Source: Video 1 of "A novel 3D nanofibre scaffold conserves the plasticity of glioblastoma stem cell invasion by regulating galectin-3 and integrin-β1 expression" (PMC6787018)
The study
The authors make electrospun polyacrylonitrile nanofibre scaffolds, aligned or non-aligned, with or without a laminin coating, to mimic fibrous brain tracts. They seed neurospheres of patient-derived glioblastoma stem cells (lines Gli4 and GliT) on them and study how the cells attach and migrate.

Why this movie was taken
It is preliminary calcium imaging of GliT cells on aligned, laminin-coated nanofibres after 6 days of migration in differentiation medium. No drug treatment is mentioned. Cells were loaded with Fluo-4 AM, a dye that brightens when calcium rises, and imaged live at 37 °C as z-stacks by multiphoton microscopy, then reconstructed in 3D with Imaris. Single panel, shown in false colour; the colour bar is labelled "Time", but the colours may instead show signal intensity (unsure). The fibres can be faintly autofluorescent. The printed clock runs from 0:00 to 2:19 (min:s) over 140 frames, about 1 s per frame; the methods state one acquisition every 2 s for 45 min, so real timing is uncertain. Scale bar 15 µm.

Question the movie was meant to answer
Does the calcium signal in these cells change over time, and if so, where in the cells and for how long?

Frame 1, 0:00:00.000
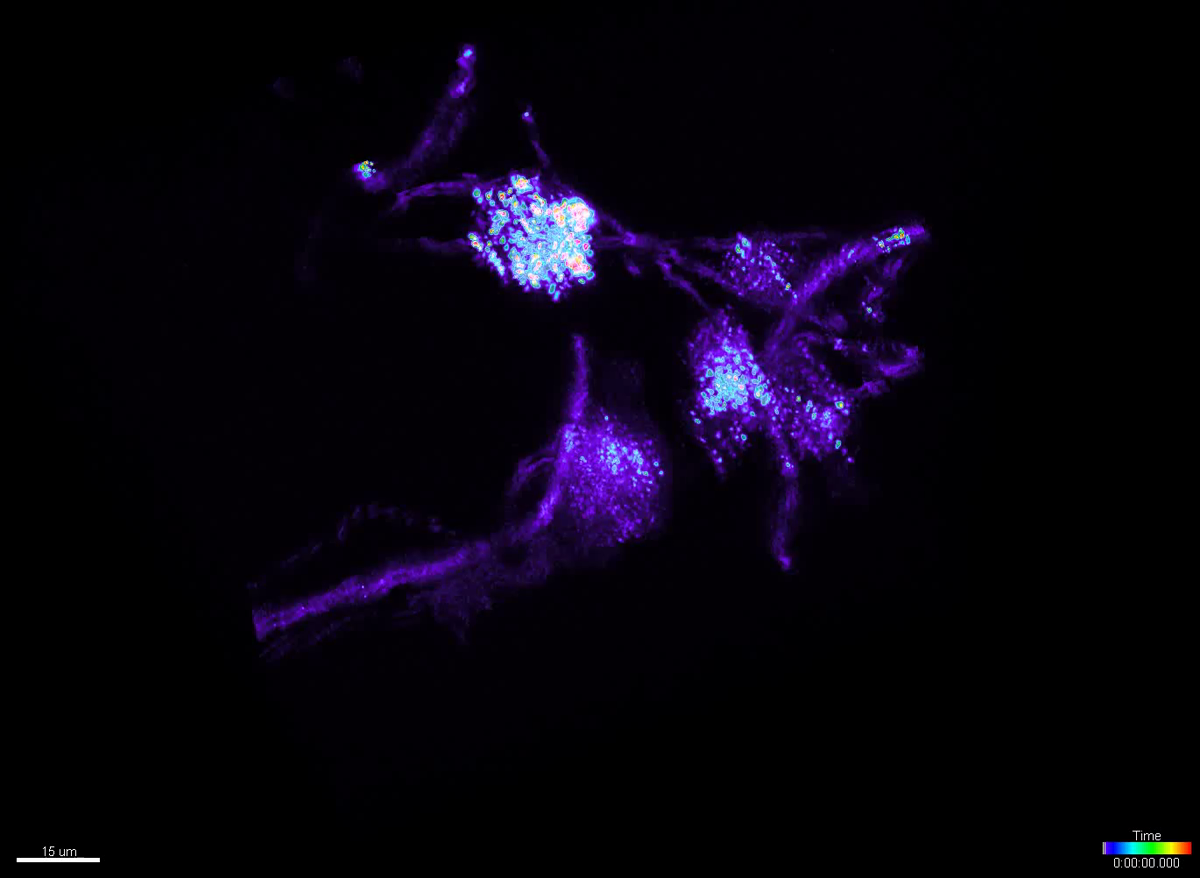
These are patient-derived glioblastoma stem cells that have migrated for six days along laminin-coated nanofibres, a stand-in for the white-matter tracts that glioma cells follow in the brain. A resting cell keeps cytosolic calcium near 100 nM by pumping it out or into the ER. Brief release through IP3 receptors, or entry through membrane channels, raises it. In migrating U87 astrocytoma cells such transients occur spontaneously, and chelating calcium slows migration (PMC4032497). Fluo-4 reports these rises, and the movie asks whether they occur here spontaneously, where, and for how long.

At the start, four or five cell bodies, the larger ones roughly 15–20 µm across, extend thin processes; the longest is followed for nearly 60 µm to where it leaves the recorded volume, so its real tip is unseen. A few straight strands could be faintly autofluorescent fibre. The cells differ strongly: one rounded cell has intense Fluo-4 signal through most of its body, its neighbours are dimmer with grainy bright clusters, and most processes are faint apart from small hotspots near some tips. The range of colours within this single time point suggests they encode intensity. The bright cell may have high calcium, but Fluo-4 is not ratiometric, so heavier dye loading, rounding or poor health could also explain it. The puncta may be calcium-rich sites or dye trapped in organelles; only change over time can help separate these.

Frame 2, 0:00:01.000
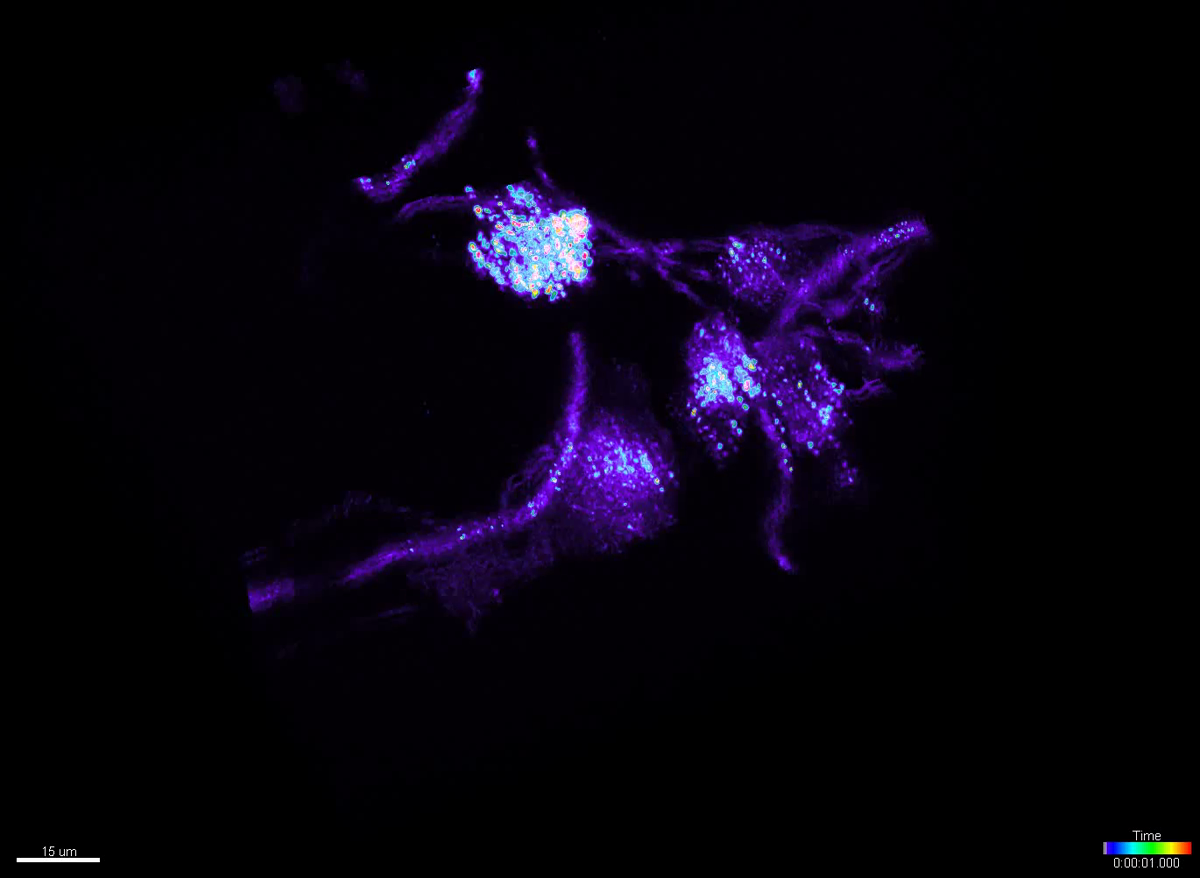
The cells show no coordinated calcium rise over this step. The rounded cell keeps strong Fluo-4 signal through its body and its neighbours stay dimmer, so the difference between cells persists, whether it comes from calcium or dye loading. What changes is local: the long process beside the lower cell now carries a row of small bright puncta along its shaft, and the separate upper process loses its intense tip cluster while weaker spots appear farther along it. These could be brief calcium release from ER or entry through membrane channels, but dye-filled organelles moving into view would look similar, and one step cannot separate them.

Several processes also lie up to about 4–5 µm from their earlier positions, while the cell bodies shift less. That is far too fast for migration in one second. If the stated 45 min spans these 140 frames, each step is nearer 19 s, but even then the cells would outrun glioma cells on patterned lines, where U87 cells move at about 50 µm/h (PMC3972233). The fibres or sample probably moved.

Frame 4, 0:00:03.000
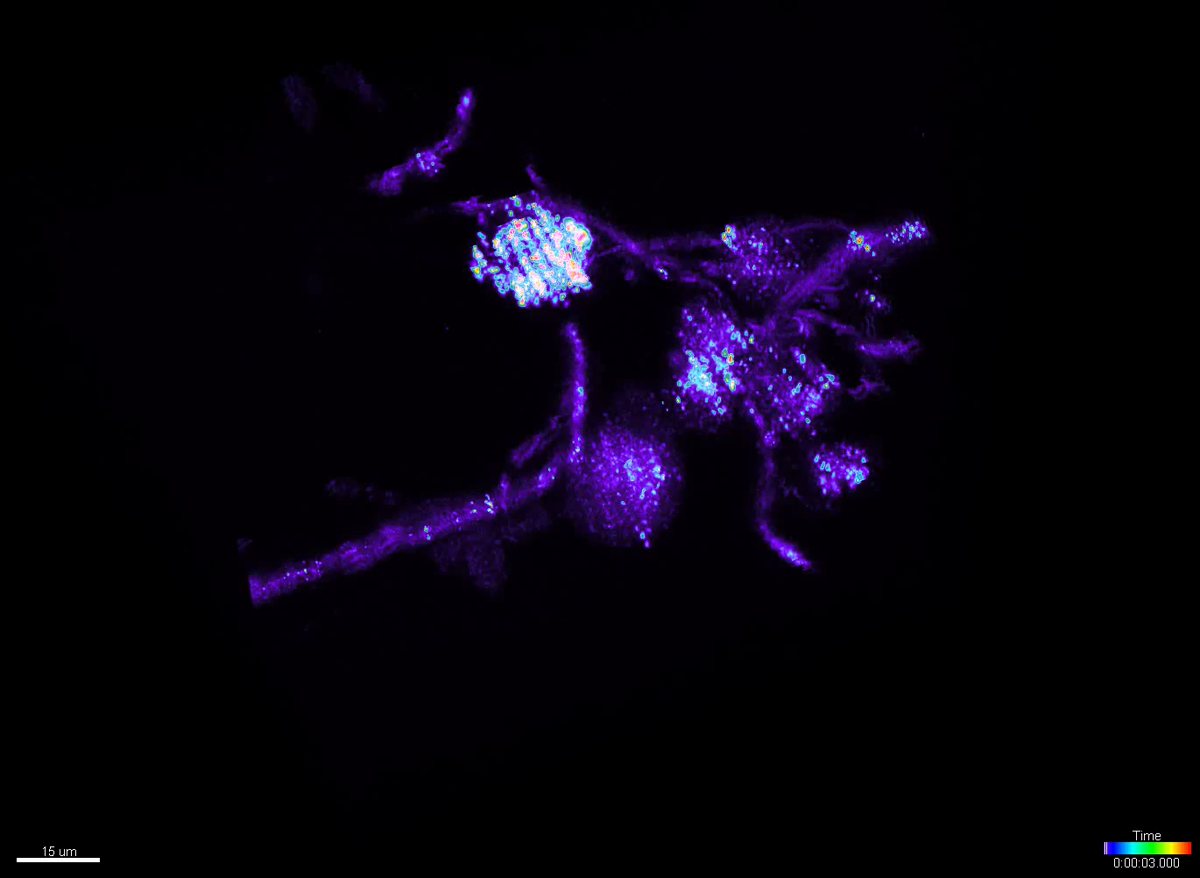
The clearest change is local: beside the right-hand cell group, a small structure that held only a few weak spots gains Fluo-4 signal over two successive steps and becomes a bright, granular cluster about 10 µm across. The steady build-up makes it a better candidate for a real event than the surrounding flicker. Calcium could be rising in a small cell or swollen process ending, through ER release or membrane entry. But its visible outline grows too, so a bleb filling with dye-loaded cytoplasm, or a cell part moving into the imaged volume, fits as well.

The rounded cell stays by far the brightest without rising overall: its brightest spots intensify slightly while its total bright area shrinks a little. The large lower cell does not brighten either, so the cells still show no shared wave. Puncta along the long and upper processes change position or vanish from step to step, which argues against stationary dye-filled organelles but not against moving ones. The descending process is brighter near its tip, but it also shifts and bends, leaving calcium and movement entangled there.

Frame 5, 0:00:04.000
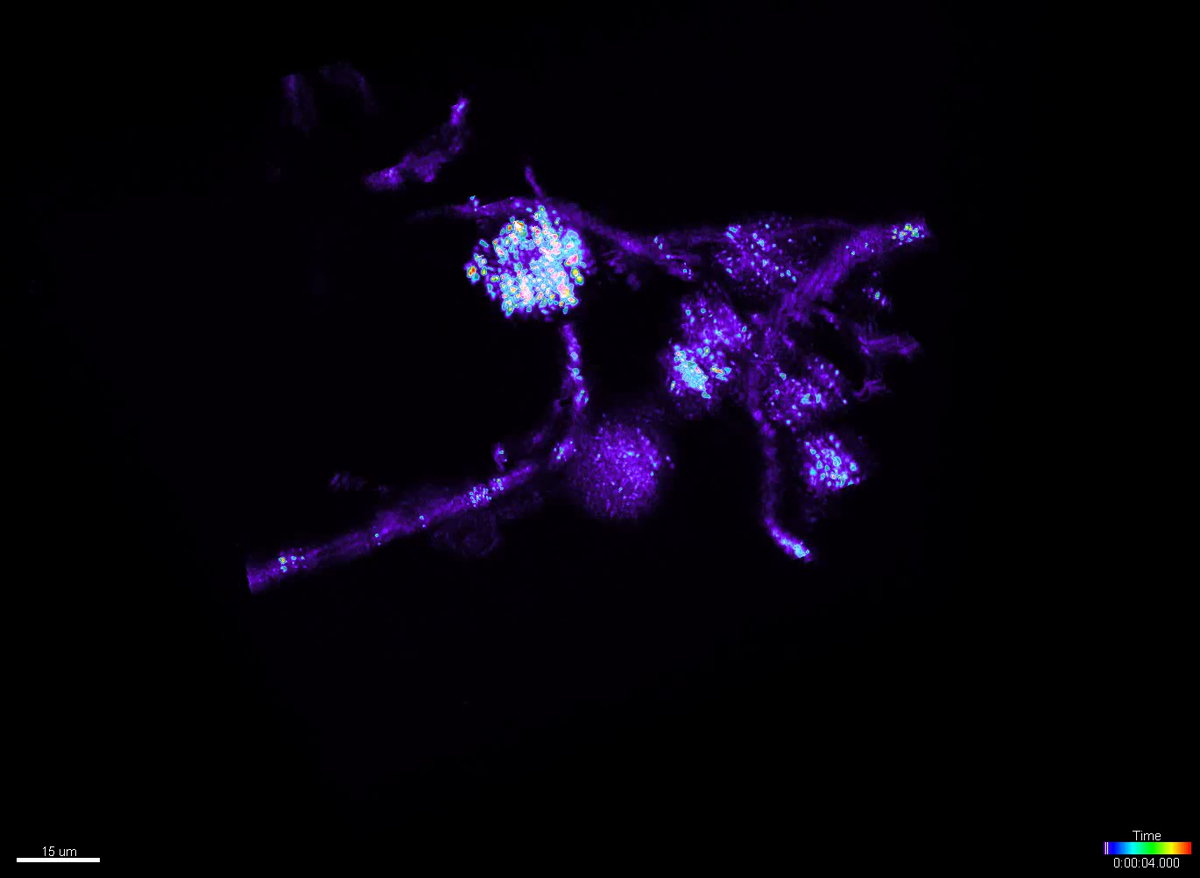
The cells still show no shared calcium rise; signals persist in some compartments and fluctuate in others. The small structure beside the right-hand group keeps its granular Fluo-4 signal, now spread across a rounder body. That outlasts one-step flicker and fits sustained calcium elevation in a small cell or bleb, although retained dye would look the same. The tip of the descending process also stays bright, making it a candidate for local calcium entry or ER release.

The intensely bright rounded cell develops a dimmer patch in its upper centre, and its bright area drops by about a tenth in this step. Falling calcium, dye loss or movement out of the sampled depth could each do this. The large lower cell loses its brighter spots, but its visible outline also shrinks, so a change in the depth sampled is as plausible as falling calcium. These two cells shift slightly toward each other, pointing to flexing fibres or sample distortion rather than uniform drift. Puncta rearrange along the long process without a clear travelling front, giving no evidence for a calcium wave.

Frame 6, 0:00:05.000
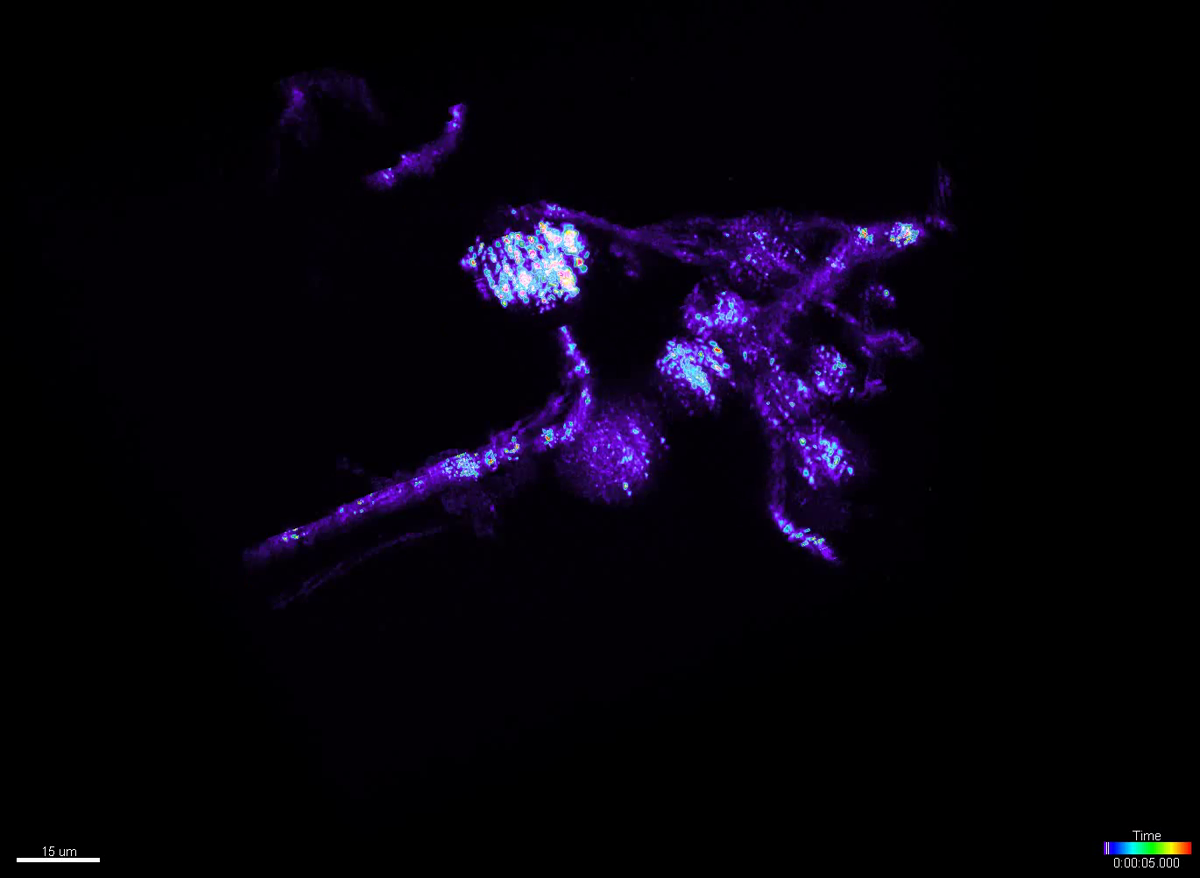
The strongest candidate for calcium activity now lies in the long process beside the large lower cell. Several Fluo-4 hotspots intensify along its near half, including a cluster roughly 6 µm long where there were only a few puncta. Local ER release or membrane entry could do this, perhaps at adhesion sites on the fibre. The hotspots appear together rather than in sequence, so no wave direction can be read. The process also swings by up to about 4 µm, so a different depth of it may be sampled.

The large lower cell regains a few bright spots on one side, so its earlier dimming was not a lasting calcium fall. The rounded cell's dim patch fills in, but its bright area has shrunk by almost a third since the start, so this cell is on a downward course. It looks flatter and striped in oblique rows, more like movement during the z-stack than a real shape change, so part of the loss may be cell volume leaving the recorded depth. Signal persists in the small body beside the right-hand group and in the descending process tip, keeping both as candidates for sustained elevation or retained dye.

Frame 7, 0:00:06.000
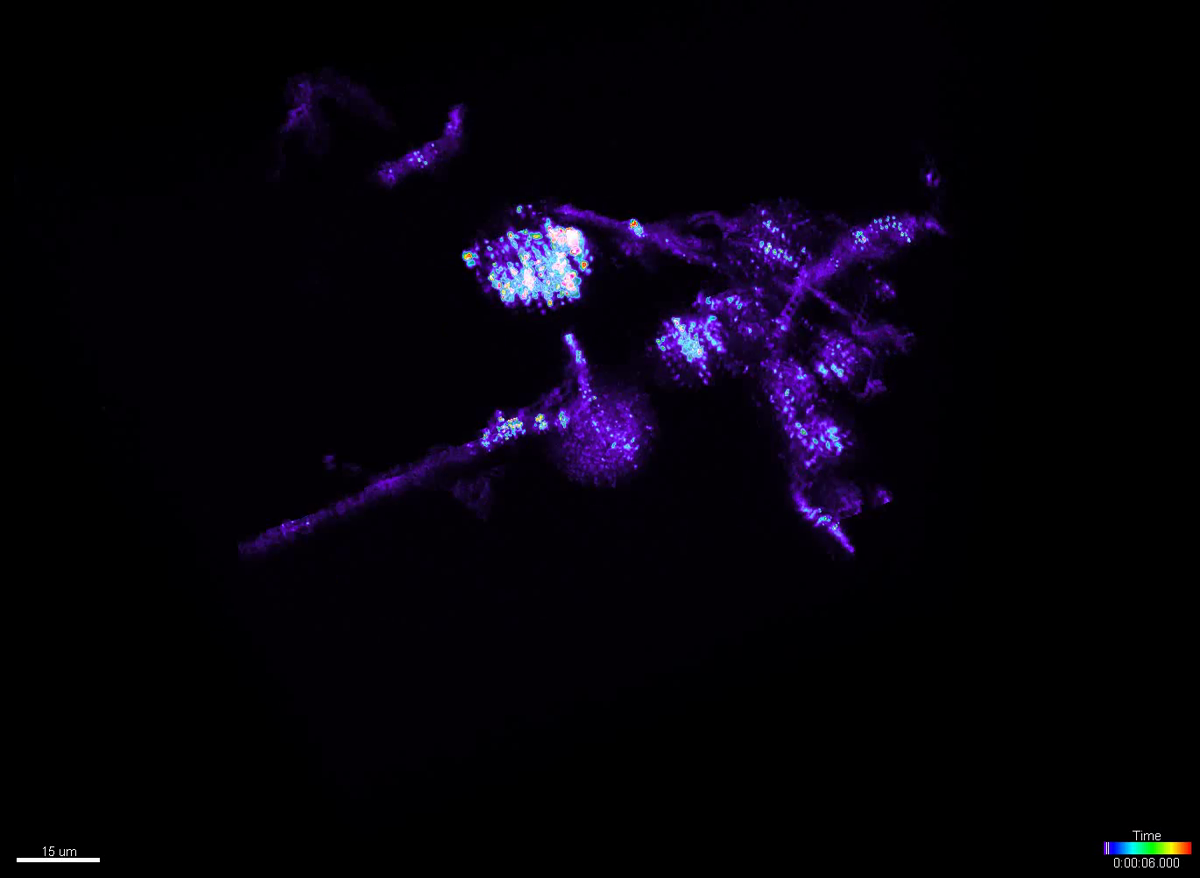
The calcium candidate in the long process was a shift in which stretch lights up, rather than a rise that held. Its Fluo-4 cluster now sits roughly 8–10 µm closer to the large lower cell, while the farther shaft has faded. Organelle transport normally runs near 1 µm/s, so carriage along the shaft is unlikely if the clock is right. Release sites switching off and on is possible, but cell and process also shift by about 3 µm and a faint strand beneath them vanishes, so a change in the depth sampled fits as well.

A compact hotspot 2–3 µm across appears on the thin process between the rounded cell and the right-hand group, a plausible local calcium puff if it recurs there. The small bodies on the far side of that group and the descending tip dim, weakening the case for steady elevation. The rounded cell stays intense, so dimming is not uniform, as simple dye bleaching would tend to be.

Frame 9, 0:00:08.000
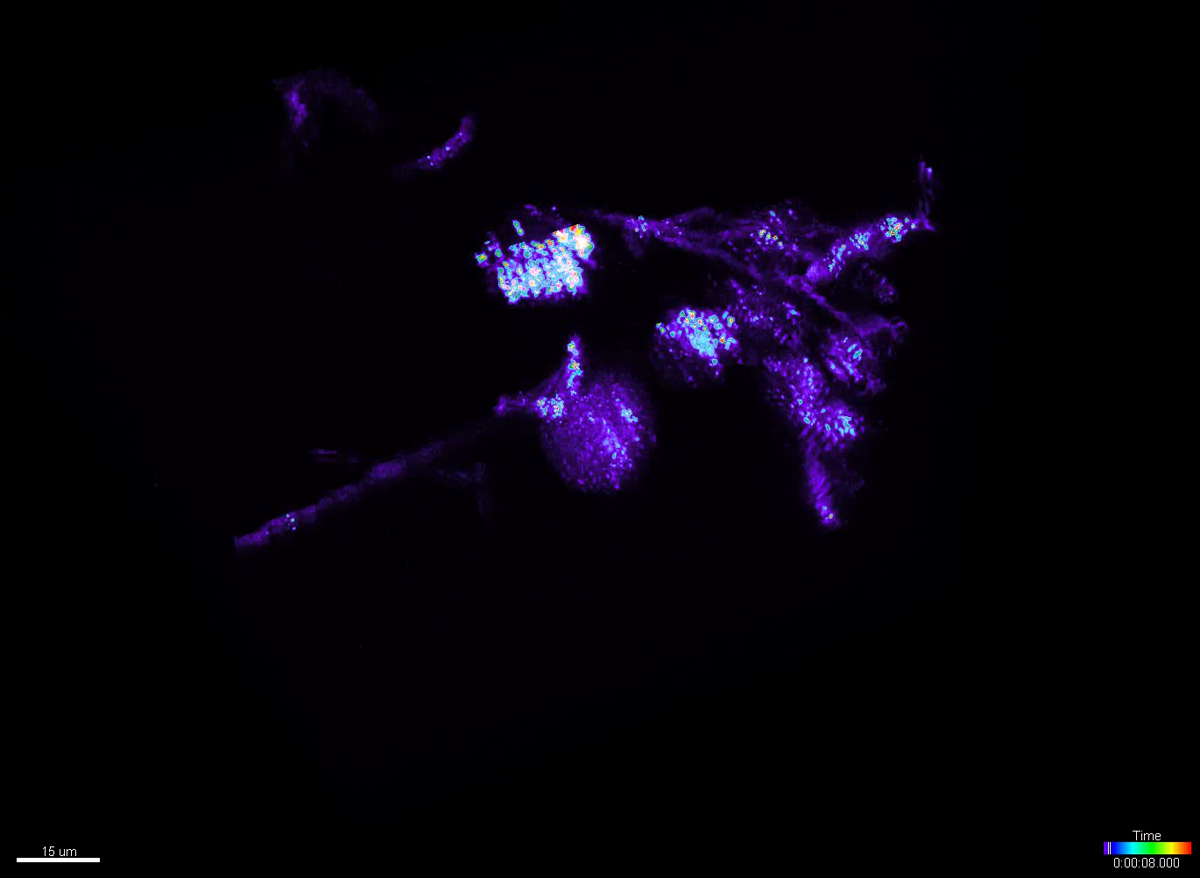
The best new candidate for a calcium rise is the cell at the near edge of the right-hand group. Its Fluo-4 signal changes little at first, then in the last step becomes stronger and spreads across the upper half of its body, while the lower part stays dim. ER release confined to one side could do this, but its dim outline also becomes more visible, so a change in the depth sampled remains possible.

In the large lower cell, hotspots leave the long process and end clustered where it meets the body, with others in the short upright process. The shaft fades sharply, then partly returns, and the body looks about 3 µm wider, too fast for ordinary swelling, so sampling depth probably explains much of this. The puff candidate on the thin process vanishes, then a weaker cluster appears near the same place, which modestly supports a recurring release site. The descending process loses its angled end, so its dimming cannot be read as falling calcium.

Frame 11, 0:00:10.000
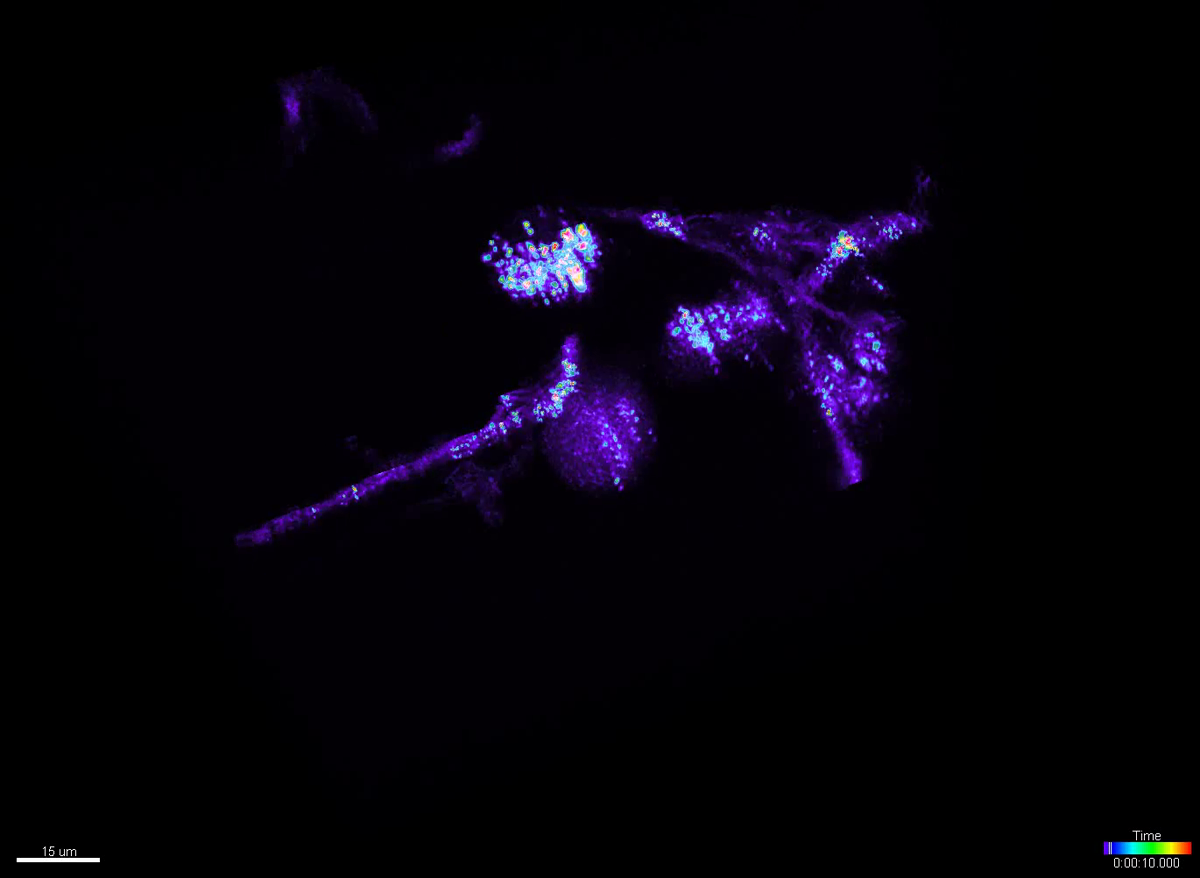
Calcium may be rising repeatedly at one place on the thin process between the rounded cell and the right-hand group. The weak Fluo-4 cluster there strengthens, then stays bright as it lengthens, moving about 4 µm with the process. Persistence over two steps strengthens the earlier recurring-site idea, perhaps clustered ER release channels, though a varicosity rich in dye would look similar. A second candidate appears on the group's upper arm, where scattered spots give way to a compact, intense cluster 4–5 µm across while the arm's tip dims. It has lasted only one step.

The near-edge cell keeps its one-sided signal, so that rise outlasts flicker, but its lit region stretches toward the group as neighbouring outlines change. The large lower cell's long process regains its whole shaft in one step, then gains puncta along its near half. Its body stays dim, giving no sign of spread into the soma. The rounded cell now has less than half of its starting bright area, a decline rather than flicker, though its flattening outline leaves lost depth possible. The descending process shifts roughly 8 µm and now ends in a flat cut, so it probably leaves the recorded depth there and its true tip cannot be followed.

